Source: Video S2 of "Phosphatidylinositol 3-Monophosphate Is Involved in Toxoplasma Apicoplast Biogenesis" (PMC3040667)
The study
The authors express a fluorescent PI3P-binding probe in T. gondii tachyzoites, parasites that multiply inside a vacuole in a host cell, to locate PI3P and to test what happens when its function is perturbed. The apicoplast is a non-photosynthetic plastid of the parasite.

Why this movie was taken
To follow both markers in live intracellular parasites while the probe is induced. Green is ddFYVE, GFP fused to two PI3P-binding FYVE domains and a destabilization domain; the drug Shield-1 (1 µM) stabilizes it and raises its level. Red is FNR-RFP, a marker of the apicoplast interior (stroma). Both are overlaid on phase contrast in one panel. Parasites grew 18 h without Shield-1; filming began 2 h after it was added, one image every 10 min. The printed clock ("mn", minutes since Shield-1) runs from 120 to 410. The vacuole of interest, with four parasites expressing both markers, starts at upper right; the field of view shifts during the movie. No scale bar is given.

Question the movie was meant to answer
With the PI3P-binding probe induced, how do the probe and the apicoplast marker behave over time as the parasites divide?

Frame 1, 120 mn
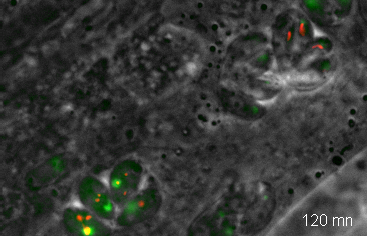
Toxoplasma tachyzoites are multiplying inside vacuoles in a host cell, and at 2 h of Shield-1 the four parasites of the vacuole of interest are building up the PI3P probe. Each tachyzoite normally has one apicoplast, a four-membrane plastid that makes essential metabolites such as isoprenoid precursors and cannot be made anew. From other work, it elongates, its ends associate with the duplicated centrosomes, and it is split between two daughters budding inside the mother (endodyogeny). Its nuclear-encoded proteins, including the FNR-RFP reporter, must be imported.

Shield-1 protects ddFYVE from degradation. At low levels the probe should report PI3P membranes; at high levels it may also occupy the lipid and keep the parasite's own PI3P-binding proteins away, so it is both sensor and perturbation.

In this vacuole the probe is still weak. FNR-RFP fills compact rods in two parasites and a bent rod in a third, probably plastids elongating before division; none is clear in the fourth. A neighbouring vacuole at lower left is already different: its parasites have brighter probe, cytosolic and in foci, and several hold multiple FNR-RFP spots, some overlapping the probe. Those spots could be dividing plastids or abnormal, mislocalized marker; one frame cannot decide.

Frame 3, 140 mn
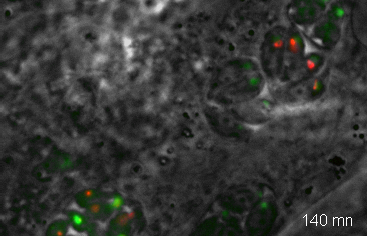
All four tachyzoites of the vacuole of interest now show one main FNR-RFP body each, so the stroma still holds its imported marker and the fourth parasite did have a plastid, probably out of focus earlier. None of these plastids has lengthened or split. The bent one became a compact spot within 10 min and stayed compact, and the rods look shorter and broader. This weakens my earlier reading of elongation before division, although a plastid turning or leaving focus would also look shorter.

The probe is still weak here, as soft patches beside or partly overlapping the plastids. That would fit PI3P on or near apicoplast membranes, but this resolution cannot separate the plastid surface from nearby vesicles.

In the neighbouring vacuole, the probe keeps bright foci, some without FNR-RFP. One parasite there now has a dim, spread-out FNR-RFP patch, possibly marker outside a compact plastid, or simply defocus. No parasite has visibly divided.

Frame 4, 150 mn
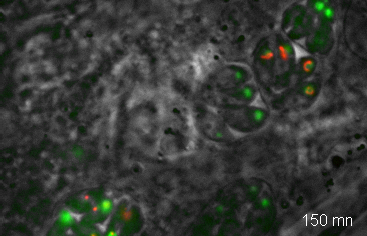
The plastids of the vacuole of interest are lengthened or curved at 2.5 h, with no split visible. Two parasites hold FNR-RFP rods, one of them bent. In the other two, the stroma curves into a C and a small ring, each around a patch of the PI3P probe. That arrangement fits PI3P on membranes against the plastid, perhaps its outer membrane or clustered vesicles. A folded plastid before division could look like this, as could early probe-induced distortion. Focus is sharper here, so the shortening I described at 140 mn was probably defocus, and elongation is plausible again.

The four parasites of the adjacent vacuole without visible FNR-RFP each show one main probe focus, suggesting one preferred PI3P-rich site per cell, although their plastids cannot be seen.

In the lower-left vacuole, large bright probe foci persist beside small FNR-RFP spots, and one parasite keeps a diffuse FNR-RFP patch. Its persistence makes dispersed marker somewhat likelier, but not certain. No daughters are visibly separating.

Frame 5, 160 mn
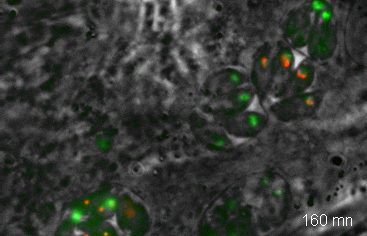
The four tachyzoites of the vacuole of interest have shifted within their vacuole, and each still keeps one main FNR-RFP body. Two parasites that looked small and round now show their full length, so they have probably turned or tilted. Their plastids changed outline too: the C is now L-shaped, and the ring is a small bent piece. My 150 mn ring and C may therefore have been curved plastids seen from another angle, which weakens the case for early distortion. Bends before division remain possible, but no plastid has clearly split and no daughters are visible.

The PI3P probe stays beside or partly over these plastids despite the movement, supporting a real association with the plastid or nearby vesicles.

In the lower-left vacuole, the diffuse FNR-RFP patch persists, now drawn out, while neighbouring spots stay sharp. Dispersed marker is thus more likely than general defocus, although that parasite may lie at another depth.

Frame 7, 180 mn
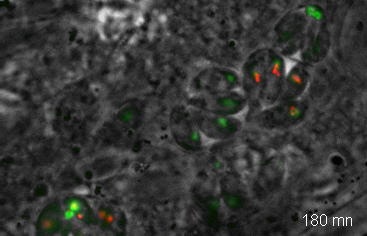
The plastids of the vacuole of interest are probably in an extended, remodelling state at 3 h, but none has been partitioned. FNR-RFP was compact at 170 mn, then appeared at 180 mn as a knobbed rod, a longer lobed body and a straighter rod in three parasites. Sharper focus could account for much of that change. Lobes could be bends or constrictions of a plastid nearing division, or early distortion, and no daughter buds are evident.

In the lowest parasite, the stroma again forms a ring around a PI3P-probe patch, as at 150 mn. Its return makes a truly curved plastid more likely than my viewing-angle explanation at 160 mn. The probe remains weak and beside the plastids.

In the lower-left vacuole, the parasites have shifted, and the diffuse FNR-RFP patch has given way to two bodies, one blurrier than the other. My dispersed-marker reading is therefore weaker: the patch may have been two defocused bodies, from either plastid division or abnormal fragmentation.

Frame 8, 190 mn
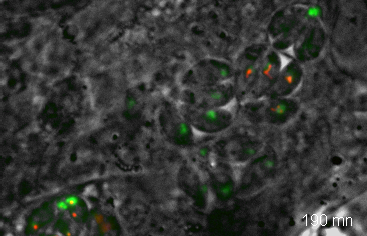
The plastids of the vacuole of interest keep remodelling at 3 h 10 min, and one now looks like a real division candidate. The knobbly, lobed FNR-RFP body of the second parasite has become a slender, continuous V, with the PI3P probe along one arm. In other work, dividing apicoplasts adopt a U or V shape as centrosomes draw their ends into daughter buds. No buds are discernible here, so a simple bend remains possible. The continuity makes the lobes at 180 mn less likely to have been constrictions.

In the lowest parasite, the stroma still borders the probe patch, but as dimmer, thinner pieces with an arm reaching away from it. A thin plastid crossing the focal plane could look broken, so this is not yet fragmentation. The other two plastids stay single and compact.

In the lower-left vacuole, the paired FNR-RFP bodies have blurred together again while nearby spots remain sharp, further supporting defocus over dispersed marker.

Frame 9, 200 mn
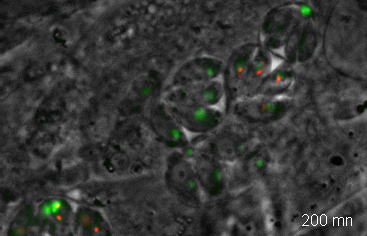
The parasites of the vacuole of interest still hold their plastids undivided at 3 h 20 min, and the division candidate has not advanced. Its slender V is now a hook, thicker at one end, curving beside a PI3P-probe patch. With no separated ends or visible daughter buds, a flexible plastid bending or turning explains this as well as division does.

In the lowest parasite, now seen at fuller length, most FNR-RFP forms a small forked piece at one side of the probe patch, with only faint traces over it. The ring has thus opened or rotated, and stable enclosure of the probe is unlikely. The probe also caps the plastid in the first parasite, extending its repeated association, but adjacent without full overlap.

In the lower-left vacuole, one of the paired blurry bodies has sharpened into a compact spot while its partner stays blurred. Two separate bodies at different depths now explain my earlier "dispersed marker" best, though whether they arose by normal division remains open.

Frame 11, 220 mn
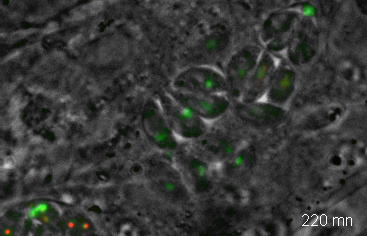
The four tachyzoites of the vacuole of interest have rearranged, and their plastids have mostly gone out of focus, although in the second parasite the marker may be starting to draw apart. FNR-RFP weakened at 210 mn. By 220 mn only traces remain in the first and lowest parasites, and a dim patch overlaps the probe in the third. In the second, faint marker lies at both ends of the probe streak. Real loss of stromal marker is unlikely, because the FNR-RFP summed over the vacuole at 220 mn is within about 5% of its 200 mn value and the spots in the lower-left vacuole stay bright. The marker has therefore blurred rather than gone, and the new overlap with the probe may also be blur. The division candidate could be separating, but neither a gap nor buds can be resolved.

In the lower-left vacuole, the blurred partner has sharpened, so that parasite area holds two compact FNR-RFP bodies, confirming my depth explanation. The two large probe foci, already touching at 190 mn, now form one beaded band, perhaps PI3P-rich compartments clustering or fusing, or simply turning into line. The compact FNR-RFP spot within them has faded.

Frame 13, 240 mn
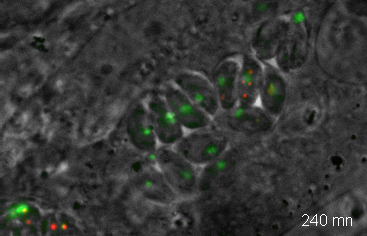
The FNR-RFP marker in the second parasite of the vacuole of interest has separated from one body into several with an orderly layout. At 230 mn one sharp spot stood apart from the probe, and by 240 mn about four small spots line up along the cell: one toward each end and two against the central probe patch. In other work, the two ends of a dividing apicoplast enter the two daughters, even when these point in opposite directions inside the mother (PMC10653800). The two end spots could therefore be the daughters' shares, which would make this plastid division in progress. The two spots left with the probe are surplus to that scheme: a remnant of the plastid's middle, abnormal fragments, or marker in vesicles. A thin, winding plastid crossing focus could still mimic separate spots, and no daughter buds are visible.

In the first parasite, a dim FNR-RFP body now lies well away from the probe; in the lowest, only a faint dot remains, also apart from it. Marker is thus parting from PI3P in three parasites. The third still has dim FNR-RFP overlapping the probe.

In the lower-left vacuole, an FNR-RFP spot has brightened again within the probe band, so its earlier fading was probably defocus.

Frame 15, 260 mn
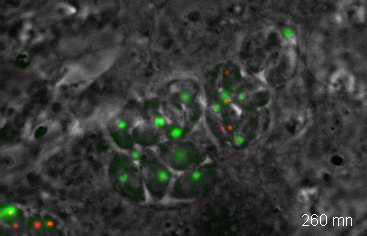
The FNR-RFP marker in the vacuole of interest is now in many small bodies of two kinds, those touching the PI3P probe and those well away from it. At least eight stay discrete while the tachyzoites turn and pack into a rosette, so the thin, winding plastid I allowed at 240 mn is less likely. Away from the probe lie a bright pair and a dimmer spot on the other side, together with a spot at the top; two sharp spots sit on the largest probe focus. The bodies away from the probe could be plastid ends going to daughters, with a remainder staying beside PI3P, but abnormal fragments or vesicles remain possible. In other work, apicoplast-protein vesicles also multiply during normal plastid elongation (PMC10653800). The third parasite's broad overlap persisted to 250 mn and has now broken up, and I can no longer assign every spot to a parasite.

The probe itself is accumulating, as Shield-1 should cause: its peak brightness here nearly doubled between 220 and 260 mn, and foci in the adjacent eight-parasite vacuole also brightened, while the focus at the pole of another vacuole did not change, which argues against a display effect, though sharper focus contributes. The adjacent vacuole rearranges but keeps about one main focus per cell. Extra internal outlines here could be daughters or tilted parasites.

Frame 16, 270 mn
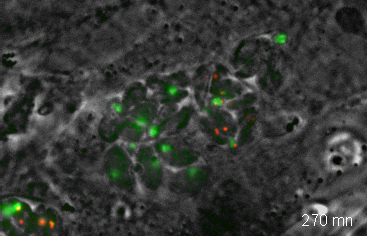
The parasites of the vacuole of interest now look more numerous, so endodyogeny is probably finishing while FNR-RFP lies in small bodies. At least five or six separate outlines can be made out, including slender ones. At the top a clear boundary runs between a faint FNR-RFP spot and a brighter one, so these two belong to different parasites. The boundary could be new, between sisters, or the old one between two mothers. No single mother can be followed through division.

About ten FNR-RFP spots are visible. Away from the probe they come mostly in pairs: the top pair across its boundary, a bright pair in a rounded outline, and two dim spots at a slender neighbour. Paired bodies are what daughters lying side by side would show if each received one plastid, so they do not by themselves indicate fragmentation. The spots still touching the probe are the harder ones to explain by clean partitioning.

The PI3P probe is brightest in two foci, one central and one at the far edge of the rosette, each touching FNR-RFP, while weaker foci lie beside the central one. Division may have shared the probe unevenly, or some foci are at another depth.

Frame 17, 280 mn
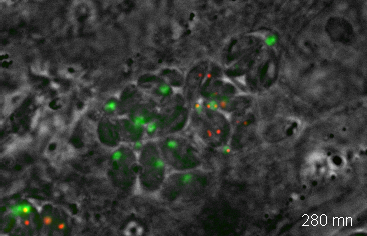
The daughters in the vacuole of interest are probably settling into place, while FNR-RFP stays in roughly the same ten or so small bodies. Better focus shows the outlines more clearly, and at the top one spot still lies on each side of the thin boundary, as expected if neighbouring parasites each hold one plastid.

The other outer pairs persist: two sharp spots, one of them elongated, in a rounded outline with no obvious partition, and a dim pair in its neighbour. Their stability argues for discrete bodies rather than a momentary optical section. They could be plastids of daughters still lying against each other, or two pieces in one parasite.

The PI3P probe now marks four main sites: the central one, one on either side of it, and one at the far edge. Each touches at least one FNR-RFP body. This weakens my suggestion of uneven sharing at division, since some foci were probably out of focus. Four sites would fit one old PI3P compartment per original parasite, each still holding some plastid marker, while the paired bodies beyond them lack obvious probe. I cannot trace each site to its mother, so this is a guess.

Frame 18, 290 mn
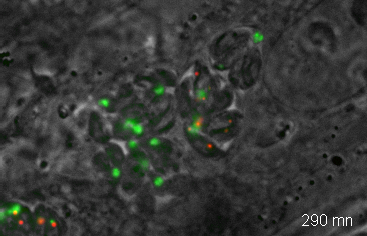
The tachyzoites of the vacuole of interest have turned and fanned apart again. Several slender, separate outlines now lie where the rounded parasite was, which fits daughters having separated by endodyogeny, though rotation to a side view could also expose them.

The PI3P probe is drawing together: the four sites of 280 mn have become two main patches, each with two or more FNR-RFP bodies on it. Smaller foci may also have left focus, but no equally bright probe remains out in the slender cells. The probe-bound FNR-RFP thus appears to travel with the old PI3P compartments rather than with the daughters.

Away from the patches, FNR-RFP still occupies separate small bodies, with no sign of a single plastid re-forming. The sharp pair I placed in the rounded parasite is no longer recognizable; one elongated parasite there shows a single bright body, and two dim bodies lie in separate slender outlines beside it. This supports one plastid per daughter. Fragments or marker-filled vesicles still fit the surplus on the probe, whose bodies remain distinct from it, more consistent with marker beside PI3P-rich membranes than mixed into them.

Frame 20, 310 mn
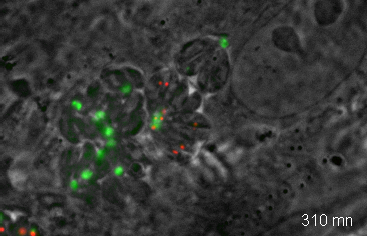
The old PI3P compartments of the vacuole of interest have collapsed into one patch where the fanned-out tachyzoites converge, and the FNR-RFP bodies are now sorted into those carried with it and those out in the slender cells. The two probe patches of 290 mn became one by 300 mn, with the total probe signal similar but the peak about half as bright again, so they gathered rather than one being lost from focus. The patch now carries about four small FNR-RFP bodies. It probably marks the residual body, the remnant left between sister parasites after division: in a companion movie of parasites expressing GFP-2xFYVE, the foci of four parasites likewise move in to an already labelled residual body as slender daughters emerge. Cell ends brought together could look similar.

The outer parasites hold FNR-RFP with little or no visible probe: a pair at the top, a pair at the bottom and two small bodies in or beside a slender cell between them. A light boundary has separated the two bottom spots since 300 mn, so they lie in two parasites, each with one body. The top pair shows no clear line here, although a boundary lay between two such spots at 270-280 mn. Fragments or vesicles remain plausible for the marker on the patch.

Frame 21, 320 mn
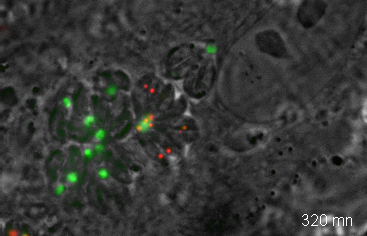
The vacuole of interest has settled into a steady arrangement: over these 10 min its tachyzoites stay fanned around the single PI3P-probe patch, and FNR-RFP neither coalesces nor visibly divides further. The same four small bodies remain on or against the patch in nearly the same order, so they are probably held there, tethered to or trapped beside PI3P-rich membranes, rather than drifting past.

The outer bodies also persist. The bottom pair is slightly rounder and wider apart, with the light boundary still between its spots, and the slender cell keeps one brighter spot with a faint partner. No line is clear between the top pair, so one parasite or two remain possible there. A very dim, blurred FNR-RFP patch also lies between the top pair and the slender cell, probably a body out of focus. The slender cell's brighter spot now carries weak probe, perhaps a new PI3P compartment beside an inherited plastid.

If the convergence point is where posterior ends meet, as in typical rosettes, these outer spots sit in the front half, where an apicoplast normally lies, and fit inherited plastids. The central cluster would then be plastid pieces or misplaced marker near a residual body, though cell polarity cannot be confirmed here.

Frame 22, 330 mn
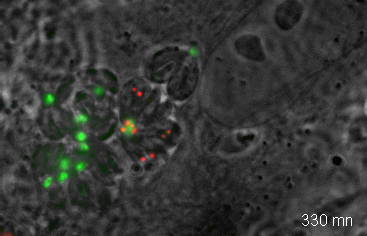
The FNR-RFP bodies of the vacuole of interest keep their number and broad grouping at 5.5 h: four on the PI3P-probe patch and three pairs farther out, with no sign of fusion or further splitting. The central bodies stay on the patch even as it becomes rounder and they close around it, so they are probably attached to the same cluster of membranes, which has turned or compacted as a unit.

In the slender cell, the faint partner is now nearly as bright as its neighbour, so their earlier inequality was probably depth. The light boundary between the two bottom spots is stronger than before, supporting one inherited plastid in each of two parasites. The top pair shows no such clear partition, so two neighbouring daughters or two bodies in one cell both remain possible there. The dim, blurred patch between the top pair and the slender cell persists, so at least one more FNR-RFP body probably lies at another depth.

The neighbouring parasites without FNR-RFP keep about nine probe foci, but the lower ones have begun to draw toward one another. This is movement of existing PI3P compartments rather than formation of new ones, and may repeat the collapse already seen in the vacuole of interest.

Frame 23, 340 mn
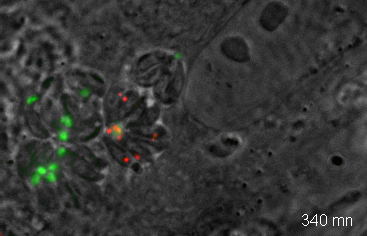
The bottom FNR-RFP pair in the vacuole of interest continues to look like ordinary inheritance. The boundary between its spots is now clear along its length, separating two slender tachyzoites that each hold one spot, so these are probably daughters that each received a plastid or a piece of one. They do not count as evidence for fragmentation. The top pair shows no clear partition in this frame, and the slender cell's two spots stay close together, so two bodies in one parasite remain possible there.

At the convergence point, the four FNR-RFP bodies persist, but one now sits beside the PI3P-probe patch with little overlap, while the other three form an arc over it. The patch is also dimmer. The cluster may have turned or partly defocused, but my idea that all four bodies are firmly attached to one membrane cluster is weaker.

In the neighbouring vacuole, four of the probe foci have drawn together into a tight group where parasite ends meet, without a change in number. Parasites repacking could do this, but it more likely repeats what happened in the vacuole of interest, old PI3P compartments collapsing toward a residual body. That it occurs in parasites without FNR-RFP suggests the gathering of probe does not depend on that marker.

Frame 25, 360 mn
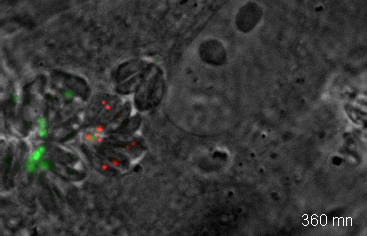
The FNR-RFP bodies at the convergence point are staying together as a cluster on the PI3P-rich patch, which looks fainter. By 350 mn the body that had sat beside the patch overlapped its edge again, so my 340 mn doubt about attachment was probably too strong. At 360 mn at least four bodies of unequal size surround what looks like specks of probe, but the patch's peak has fallen by only about 15% since 350 mn, and probe foci in the neighbouring parasites dim too. This is probably focus or display rather than membranes dispersing.

The cluster lies in a lighter, granular area between the tachyzoite ends rather than in an obvious cell body. This modestly supports a residual body holding plastid pieces or marker vesicles left out of the daughters, though no membrane outlines it. Among the neighbouring parasites, the lower foci have meanwhile merged into one elongated group at their own convergence point, so PI3P gathers this way there too.

The three outer pairs neither fuse nor split further, as expected of settled single plastids in neighbouring daughters. The top pair still shows no clear partition, so two bodies in one parasite cannot be excluded there.

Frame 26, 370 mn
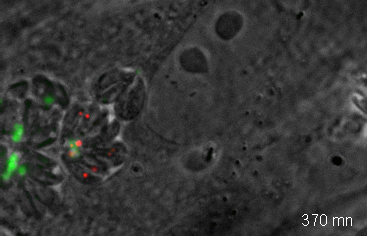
The PI3P-rich membranes at the convergence point of the vacuole of interest have not dispersed: the probe again forms a brighter patch among the FNR-RFP bodies. Several probe foci in the neighbouring vacuole brightened over the same interval, which confirms that the fading at 360 mn was mostly a focus change.

The cluster keeps its place, but its members look different. One large, bright body sits at the patch edge, a small one lies within it, and a dim one with a fainter partner overlaps its far end. The separate small body seen beside them at 360 mn is no longer distinct. It could have joined the large body, but moving out of focus or behind it is as likely, so I would not call this fusion.

The three outer pairs persist. The bottom pair remains split by the boundary between two tachyzoites, supporting inheritance. The top pair has turned slightly, and a faint light line now ends between its two spots. This hints that it too straddles two slender parasites, as at 270-280 mn, but the line is much weaker than the bottom boundary. If so, all three outer pairs could be single plastids in neighbouring daughters, leaving only the central cluster as surplus.

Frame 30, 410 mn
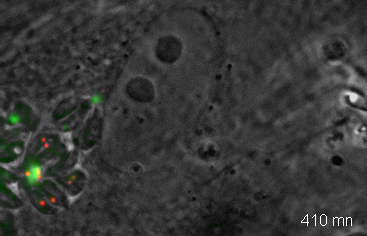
The FNR-RFP marker in the vacuole of interest ends the movie at almost 7 h in separate small bodies of two kinds: pairs out among the slender daughters, and a cluster left on the PI3P-probe patch where they converge. The central bodies rearrange around the patch: four or five are distinguishable at 390 mn, and by 410 mn one sits on one flank while others overlap the opposite edge. Their reappearance as separate bodies further weakens fusion at 370 mn.

The patch brightens abruptly by 400 mn, but so do weaker foci, cytosol and background as the brightest foci leave the field, so display rescaling could explain this better than new probe accumulation. One slender-cell body overlaps weak probe, and even the bottom pair shows a trace, so "no obvious probe" there was partly a detection limit.

The bottom pair fits inheritance by two daughters. A short light line reaches the top pair too, so it may also lie in two cells, but this is not settled. Overall, the parasites apparently divided with plastid marker passing to most visible daughters, while several marker bodies stayed behind with the old PI3P compartments, probably in a residual body. This could be PI3P masking disturbing plastid division, but without a probe-free control the movie cannot prove cause.

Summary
Toxoplasma tachyzoites divide by building daughters inside the mother. The apicoplast, normally one per cell, must be divided between them and supplied with imported proteins. Shield-1 stabilizes the probe, which binds PI3P and may also mask it.

In the vacuole of interest, four parasites held mostly single, elongated, bent or branched FNR-RFP bodies from 120 to 200 mn, with weak PI3P probe beside or over them. Such changing shapes also occur in normal elongation (PMC10653800). At 210-220 mn the marker blurred through focus without being lost overall. By 240 mn the second parasite had one spot toward each end and two against the central probe, and about ten small bodies were visible by 270 mn. Probe brightness nearly doubled from 220 to 260 mn, partly perhaps through focus. More parasite outlines emerged at 270-290 mn, so daughters had probably separated.

Between 280 and 300 mn the separate probe foci collapsed into one patch where the daughters converge, carrying about four FNR-RFP bodies. Three outer pairs and a dim, out-of-focus body lay among the daughters, and this held to 410 mn. A clear boundary divided the bottom pair from 300 mn; the top pair had one between its spots at 270-280 mn and a fainter hint at 370 mn.

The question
Largely answered for behaviour, not for cause. The probe began as one weak patch beside each plastid, brightened, and then gathered into a single central patch as the parasites divided (280-300 mn). FNR-RFP changed from single rods into small bodies of two kinds: some reached the daughters, probably about one each where boundaries can be seen, and at least four stayed with the probe at the convergence point. The outer pairs fit inheritance; the central cluster is the real surplus and suggests incomplete partitioning.

The gathering of probe was not confined to this vacuole. A neighbouring group of parasites without FNR-RFP drew its foci together at 330-350 mn, and in a companion movie of GFP-2xFYVE parasites the foci also collapse into a residual body as daughters emerge, with small new foci appearing in them.

The movie does not resolve the fission event or trace each daughter. It cannot distinguish plastid fragments from marker vesicles. Without parasites lacking the probe or Shield-1, it cannot show that masking PI3P was the cause.

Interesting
First, the central cluster holds four or five FNR-RFP bodies, and four parasites entered division. Each mother may have left a piece of its plastid with its old PI3P compartment, delivered to a shared residual body. The clustering is clear; the one-per-mother origin is a guess. In other work, disturbing the plastid's link to the centrosomes leaves it in one daughter or in the residual body (PMC10653800). Faster three-dimensional imaging with a plastid-membrane marker and a parasite-surface label could test this.

Second, the daughters between the top pair and the slender cell seem to lack FNR-RFP, but a dim, blurred signal stays there from 300 mn to the end, so at least one body probably lies at another depth. Seven or possibly all eight daughters may therefore have received marker. Whether each share includes plastid DNA is unknown; labelling that DNA, and following daughters into a second host cell for delayed death, would tell.

Third, the lower-left vacuole already had brighter probe and multiple FNR-RFP spots at 120 mn, so disruption may depend on probe dose. Confidence is low: this is one vacuole, its earlier history is unknown, and it may simply have been at another stage of division. Titrating Shield-1 and scoring plastids per parasite, with a FYVE mutant that cannot bind PI3P as control, would test this.

